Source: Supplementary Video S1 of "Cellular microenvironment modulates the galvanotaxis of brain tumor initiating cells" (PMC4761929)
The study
The authors culture patient-derived glioblastoma cells in a microfabricated chip, apply a direct-current electric field through Ag/AgCl electrodes embedded in agarose, and track single cells by time-lapse, on coated surfaces or in 3D gels, with or without inhibitors.

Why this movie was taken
It is the basic 2D recording of GBM612 cells (proneural subtype), seeded on a poly-L-ornithine/laminin surface. The label reads "wild type"; no inhibitor is mentioned. The image is greyscale transmitted light (it looks like phase contrast), with no fluorescent marker. One panel: cathode (-) on the left, anode (+) on the right, with a white arrow pointing from anode to cathode. The printed field is 0.5 V/cm in the first frame and 1 V/cm in the last; when it changes is not stated. The clock runs from 00:00 to 07:05; it is printed "MM:HH" but is probably hours:minutes, which over 86 frames gives about 5 min per frame. Scale bar 100 µm.

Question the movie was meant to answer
Does an applied electric field affect the shape, orientation or movement of these cells, and does its strength matter?

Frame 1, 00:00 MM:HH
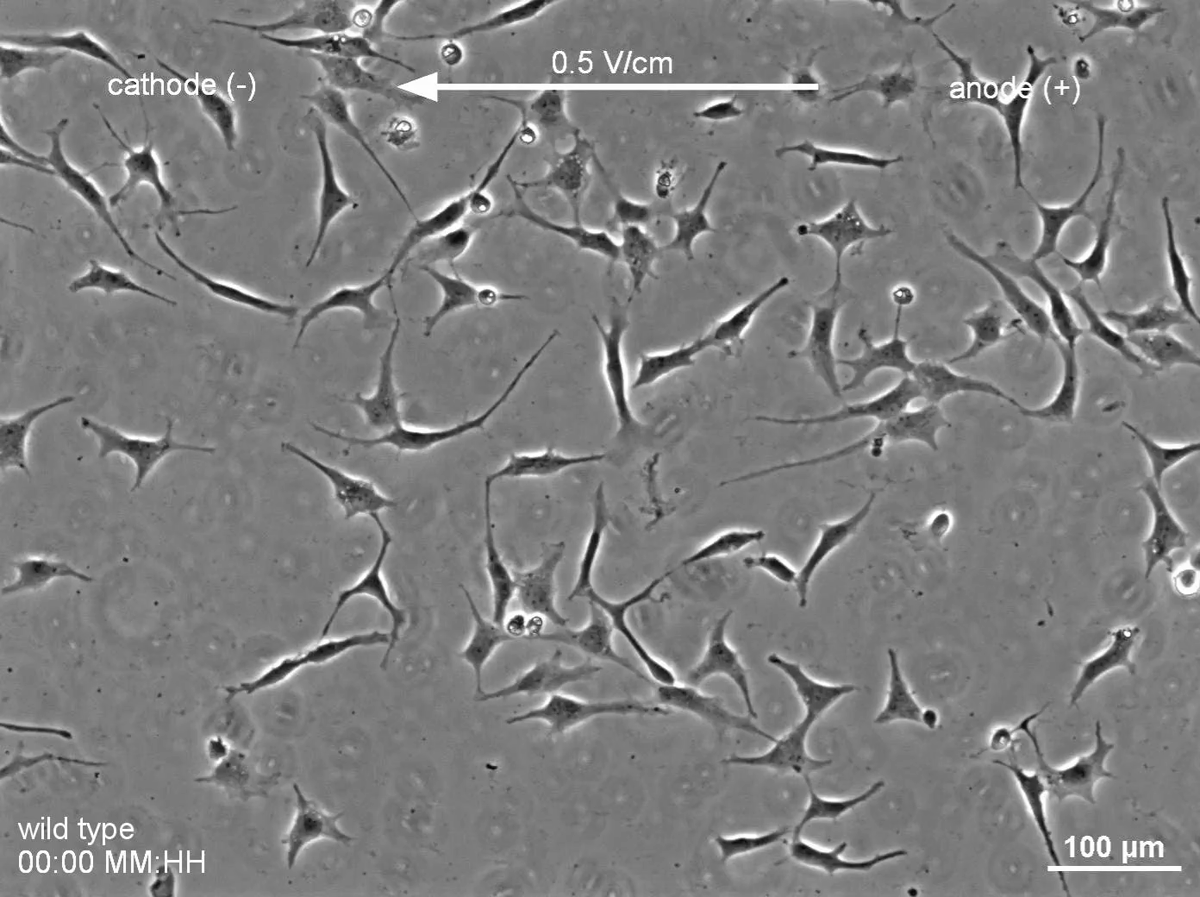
These patient-derived glioblastoma cells are gripping a laminin coat, which they typically bind through integrins, and they are spread and polarised with no common direction. Many are spindles with one or two long processes, while others are stellate with three or more short arms. The processes point along, across and oblique to the field axis, and several touch neighbouring cells in loose chains and clusters. A few small, rounded, phase-bright bodies are probably poorly attached, dying or dividing cells.

In migrating cells generally, actin polymerisation driven by Rac and PI3K pushes out a leading edge, new adhesions hold it, and myosin II pulls the rear forward. Without an outside cue, that front arises wherever internal signalling or contact favours it. A direct-current field could bias the choice: in other cells it redistributes charged membrane proteins, alters ion-channel activity and skews signalling between the two sides. At 0.5 V/cm, a 100 µm cell lying along the field spans only about 5 mV, so any response must come from amplifying a weak asymmetry.

The experiment asks whether that asymmetry reorients or steers these cells, and whether a stronger field does more. A single frame cannot show movement, but these varied orientations give the baseline.

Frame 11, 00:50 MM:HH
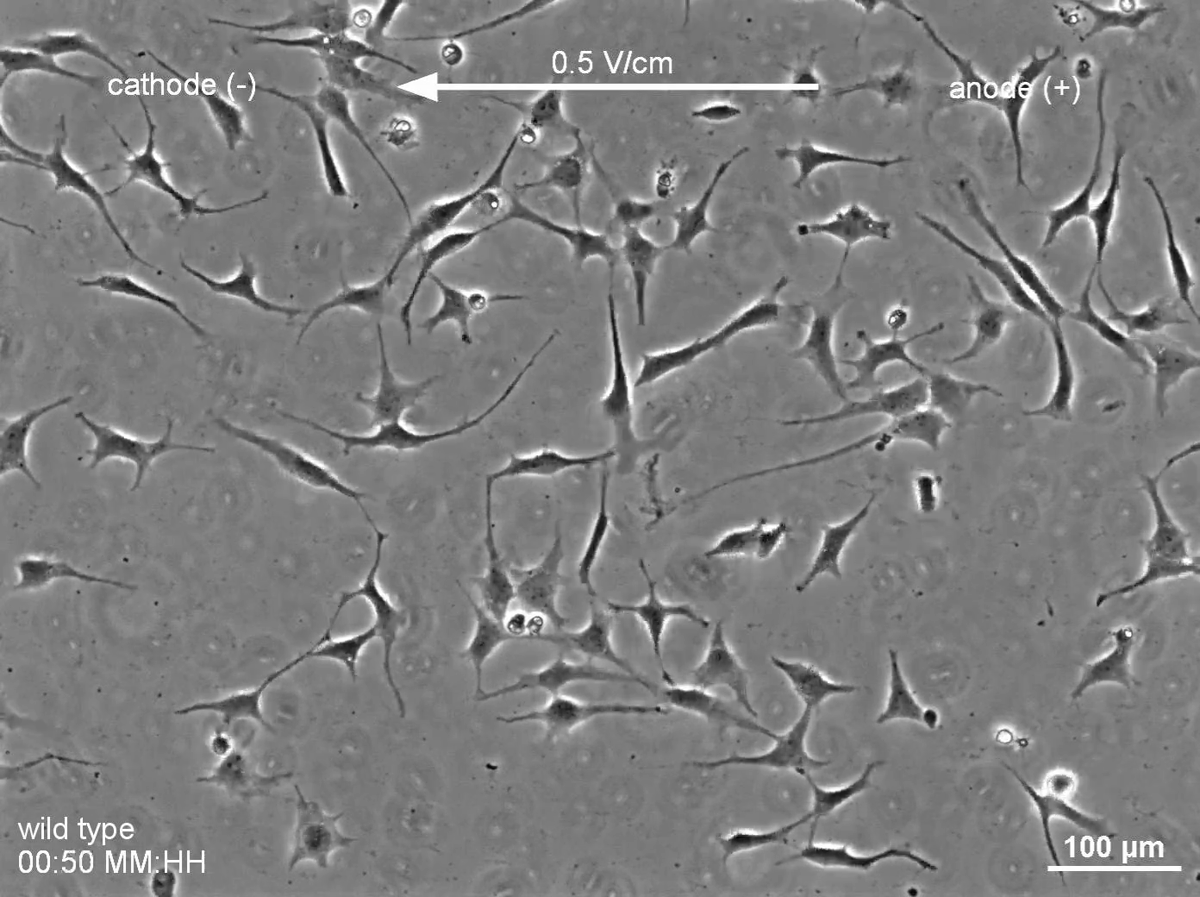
The cells are actively crawling and remodelling, but after 50 minutes at 0.5 V/cm they show no obvious shared direction or axis. One spindle on the cathodal side glides about 40 µm, mostly cathodeward, drawing out a long tapered body, while its neighbours nearer the cathode shift or extend toward the anode, and a central cell slides across the field. A long body in the lower chain resolves into two cells pulling apart, still joined by a thin process. Each cell is probably still choosing its front through local actin protrusion, adhesion and contact, with any field-induced asymmetry too weak or too slow to dominate.

Rounding and respreading continue too. At the anodal edge, a bright round cell becomes irregular, then flattens into a spindle within about 25 minutes, probably leaving mitosis. Nearby, a stellate cell retracts its arms and becomes a bright sphere, consistent with mitotic rounding, though detachment or death remains possible.

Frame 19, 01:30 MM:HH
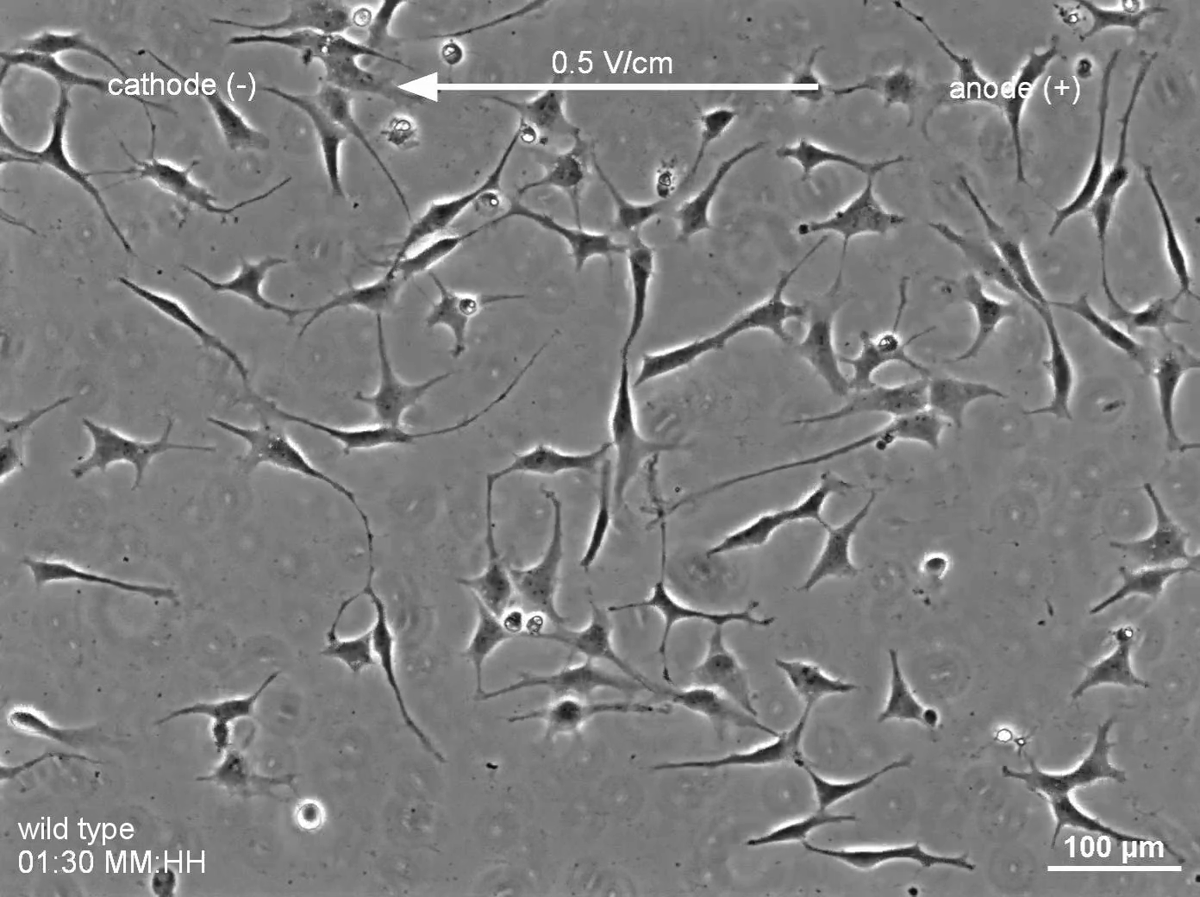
The cells keep crawling and reshaping at 0.5 V/cm, and a few now advance toward the anode, but the population still shares no direction. A slender spindle on the cathodal side glides about 30 µm obliquely anodeward, and a tapered cell below it and a central stellate cell lengthen anodal processes. Other cells extend across the field, and one lower spindle reaches toward the cathode. This could be a faint early bias, but it is equally what independently polarising cells would produce. Contacts also turn over: a cathodal chain loses a link, while central cells meet end to end.

The bright sphere near the anodal edge was in mitosis. It elongates at 01:05 and is two bright daughters at 01:10; within about 10 minutes both are flattening and fanning out arms in several directions, presumably rebuilding adhesions on laminin. On the cathodal side, another stellate cell withdraws its arms and rounds up within about 10 minutes, between 01:00 and 01:10, then stays round, probably as myosin tension rises and adhesions disassemble for mitosis. A compact central pair flattens and elongates, possibly daughters respreading.

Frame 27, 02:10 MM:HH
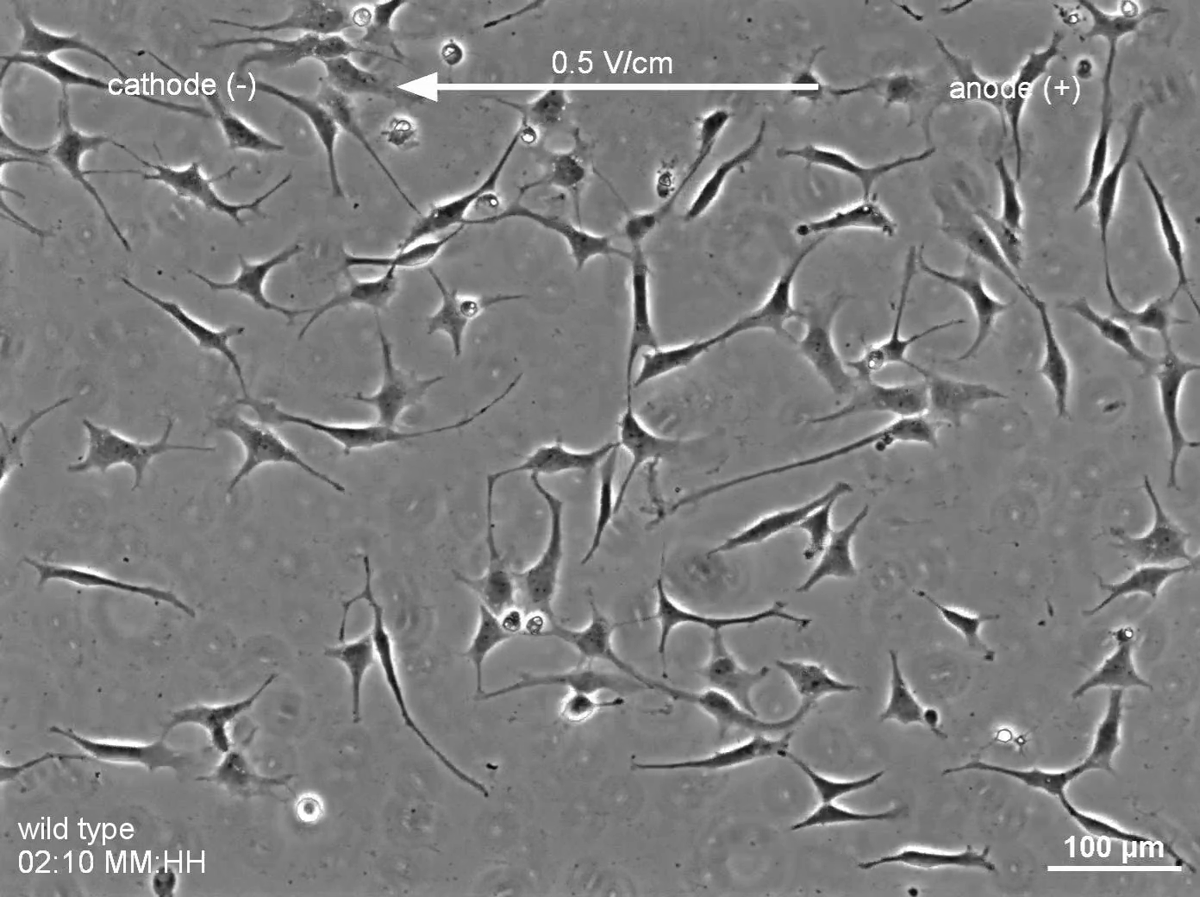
At 0.5 V/cm an anodal tilt is becoming more plausible, though still unproven. Near the anodal side's lower edge, two spindles glide roughly 30-40 µm anodeward, and a central stellate cell withdraws its cathodal arm while lengthening the anodal one. The lower chain's slender cell also extends obliquely anodeward. Against this, a long central cell retracts its anodal process, and a branched cell near the anode pushes an arm about 40 µm cathodeward. If the field is biasing front choice, local protrusion and contact can still override it.

The thin link in the lower chain finally parts between 02:00 and 02:05. Both ends shorten, the upper cell's most, as expected of a process under actomyosin tension that loses its anchorage.

Rounding remains asynchronous. A small bright cell on the anodal side spreads into a short spindle within about 25 minutes, and the tapered cell at the cathodal edge elongates. A lower central cell turns phase-bright, perhaps rounding. The cathodal sphere stays round without visibly dividing, so its mitosis remains unconfirmed.

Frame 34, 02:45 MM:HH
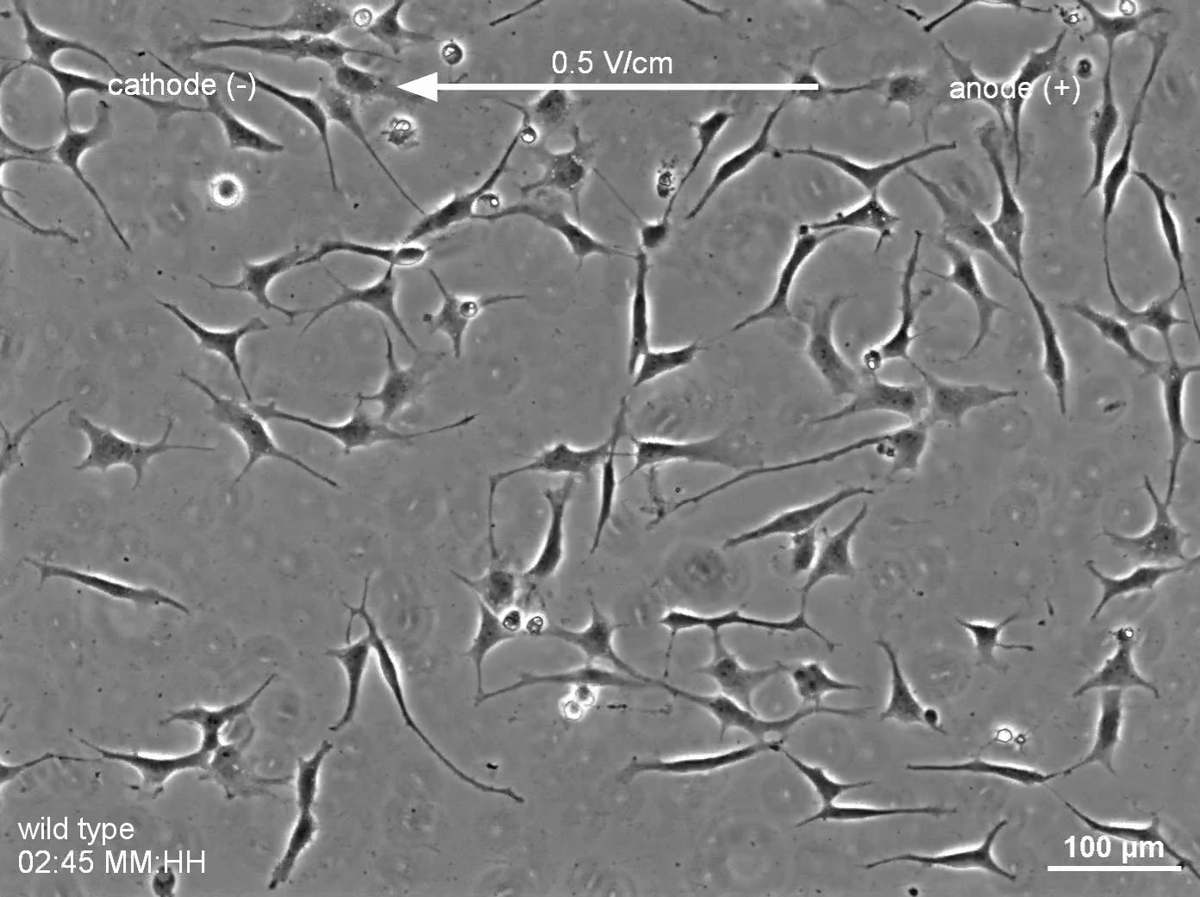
Two of the rounded cells were in mitosis. The cathodal sphere pinches into two at 02:15, after about 65 minutes round, and by 02:30 its daughters are flattening; they then elongate end to end, mostly across the field. The cleavage is presumably an actomyosin ring closing at the spindle midplane, and respreading follows as adhesions reform on laminin. The lower central cell stays round for about 35 minutes, then splits at 02:45. A stellate cell on the cathodal side pulls in its arms between about 02:30 and 02:45 and becomes a sphere, probably entering mitosis.

Among the crawling cells the anodal tilt persists but stays slight at 0.5 V/cm: cell bodies drift anodeward by only about 2 µm/h on average. A central cell freed from its lower arms fans a broad lamella anodeward, several spindles advance 15-25 µm that way, and a lower cell lengthens its anodal process. Yet a long cathodal-side cell shortens its anodal process, and others extend cathodeward, so the field, if acting, still only biases front choice. A central bridge between two cells also parts.

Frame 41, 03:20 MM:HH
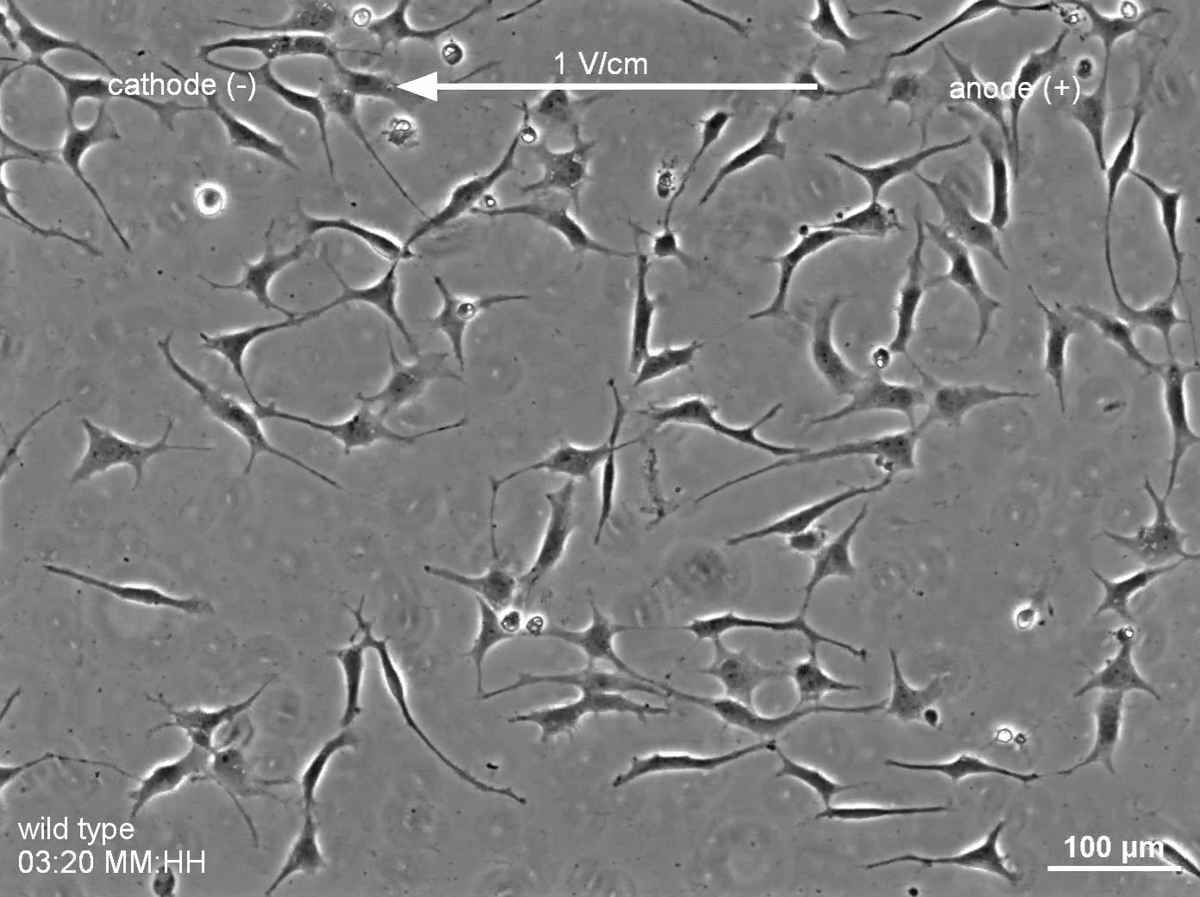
The printed field doubles to 1 V/cm at 03:05, but the cells do not yet drift anodeward any faster: body displacement still averages only about 2 µm/h, as before the switch. That image repeats the one at 03:00, so just 15 minutes of new behaviour follow. Individual cells remodel in the anodal sense. A cathodal-side stellate cell withdraws about 40 µm of cathodal process and grows its anodal arm to meet a neighbour, while its body shifts only about 15 µm. An upper branched cell also withdraws about 40 µm of cathodal process, and the broad anodal lamella narrows into two branches. Probably, anodal protrusion is being paired with myosin-driven release of cathodal adhesions, with the body lagging. Some of this began at 0.5 V/cm, so the stronger field cannot be credited. Exceptions persist: a lower spindle glides about 20 µm cathodeward.

Division continues through the switch. The lower central daughters flatten within about 10-15 minutes and spread roughly along the field. A stellate cell on the anodal side withdraws its arms and is round by 03:20, probably entering mitosis; the cathodal sphere remains undivided. A long anodal-side body also parts into two cells by 03:15.

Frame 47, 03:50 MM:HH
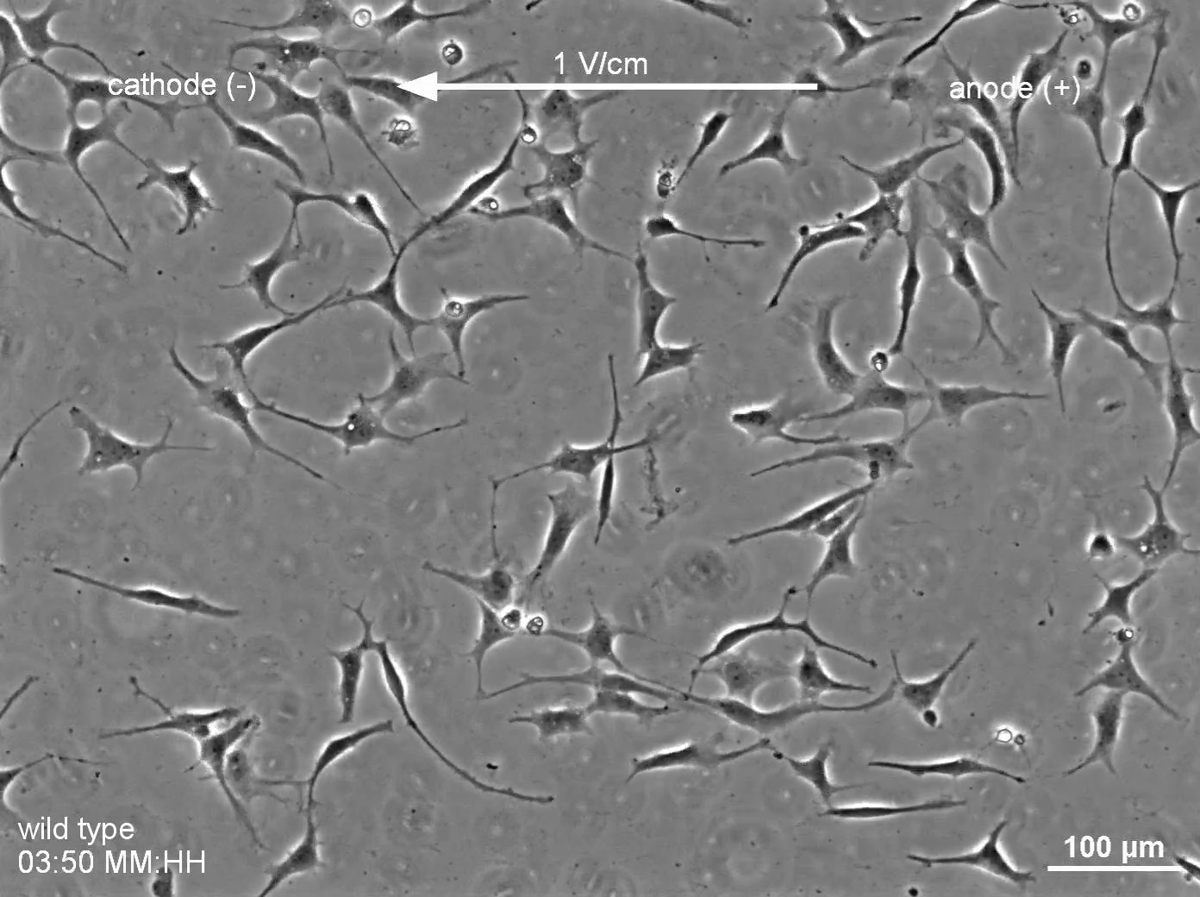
After about 40 minutes at 1 V/cm, the cells are more clearly biased toward the anode, with bodies now drifting roughly 4-5 µm/h that way on average, and rear release stands out. A central spindle's cathodal end detaches, thickens and recoils about 70 µm by 03:50, while the long tail of the cell beneath shortens by a similar amount, probably as myosin II tension outpulls weakening laminin adhesions. Front growth is also quick: a compact central cell drives a thin process about 80 µm straight anodeward, mostly after 03:35. The cathodal-side spindle glides about 20 µm the same way. Neighbours still extend cathodeward, and time and field strength remain confounded.

The anodal-side cell I took for mitotic does not divide: it becomes teardrop-shaped, with a tapered rear, and travels about 80 µm obliquely anodeward. It is probably a loosely attached cell crawling rapidly; passive drift is less likely, since nearby round bodies stay put.

The cathodal sphere cleaves by 03:30, confirming mitosis, and its products spread into a ragged, arm-bearing cluster.

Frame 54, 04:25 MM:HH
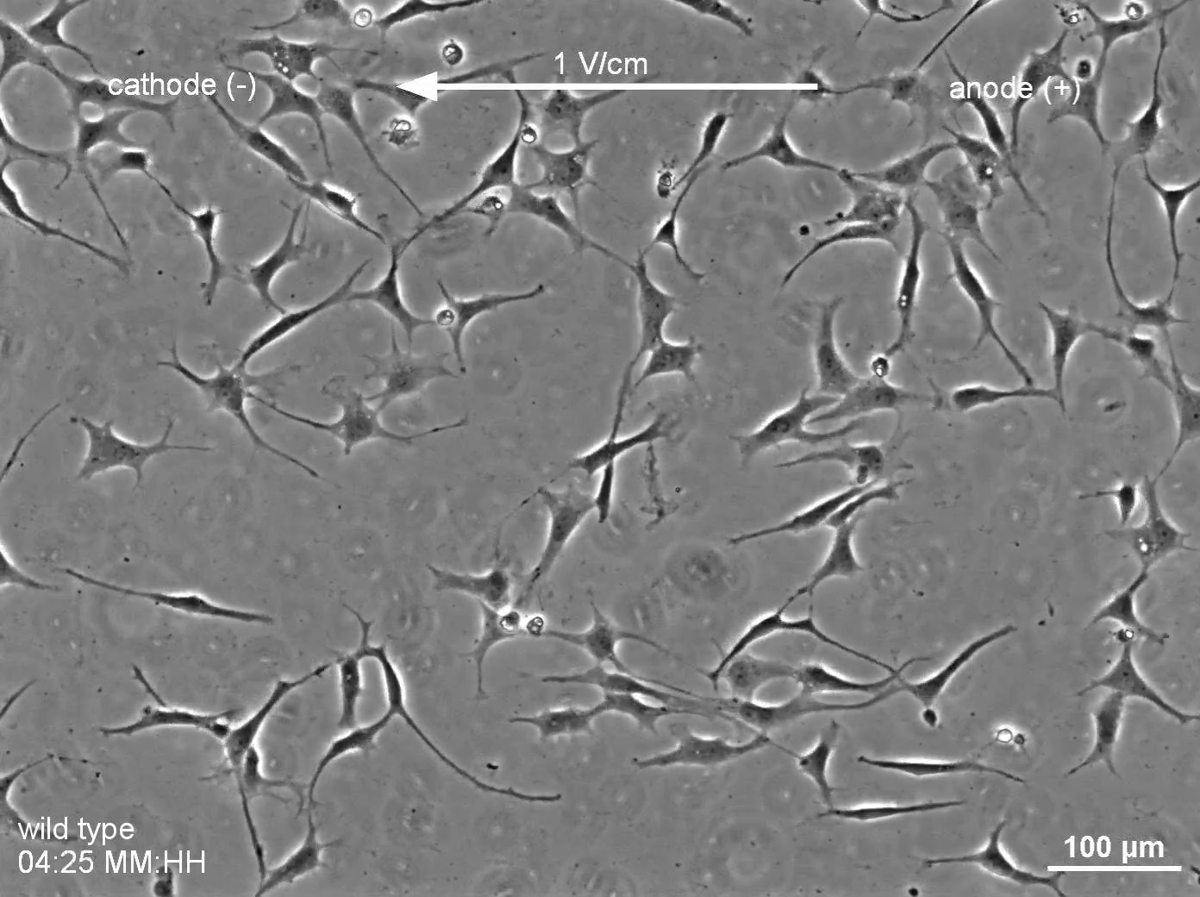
The anodal bias persists at 1 V/cm, and rear release is again its clearest component. The central stellate cell loses its roughly 60 µm cathodal arm, a lower cell shortens its cathodal process by about 45 µm, and an anodal-side cell breaks from its cathodal neighbour by 04:25 and pulls its rear forward. Probably, myosin II tension is outpulling cathodal adhesions while anodal ones hold. The cathodal-side spindle glides another 20-25 µm anodeward, and a lower cell lengthens its anodal arm by about 30 µm.

Fronts remain provisional, however. The thin anodal process I described as quick front growth collapses within about 10 minutes, and its cell re-extends obliquely across the field, so that protrusion had not secured lasting adhesion. In the lower cathodal cluster, a cell grows an arm about 65 µm obliquely anodeward and meets another cell.

The two daughters from the 03:30 cleavage crawl apart. By 04:25 only a thin strand joins them: one fans a lamella toward the cathode, while the other pushes an arm mostly across the field. Neither has taken up the anodal bias.

The teardrop-shaped cell moves about 40 µm, mostly across the field, then sprouts arms, which strengthens the case for active crawling over drift.

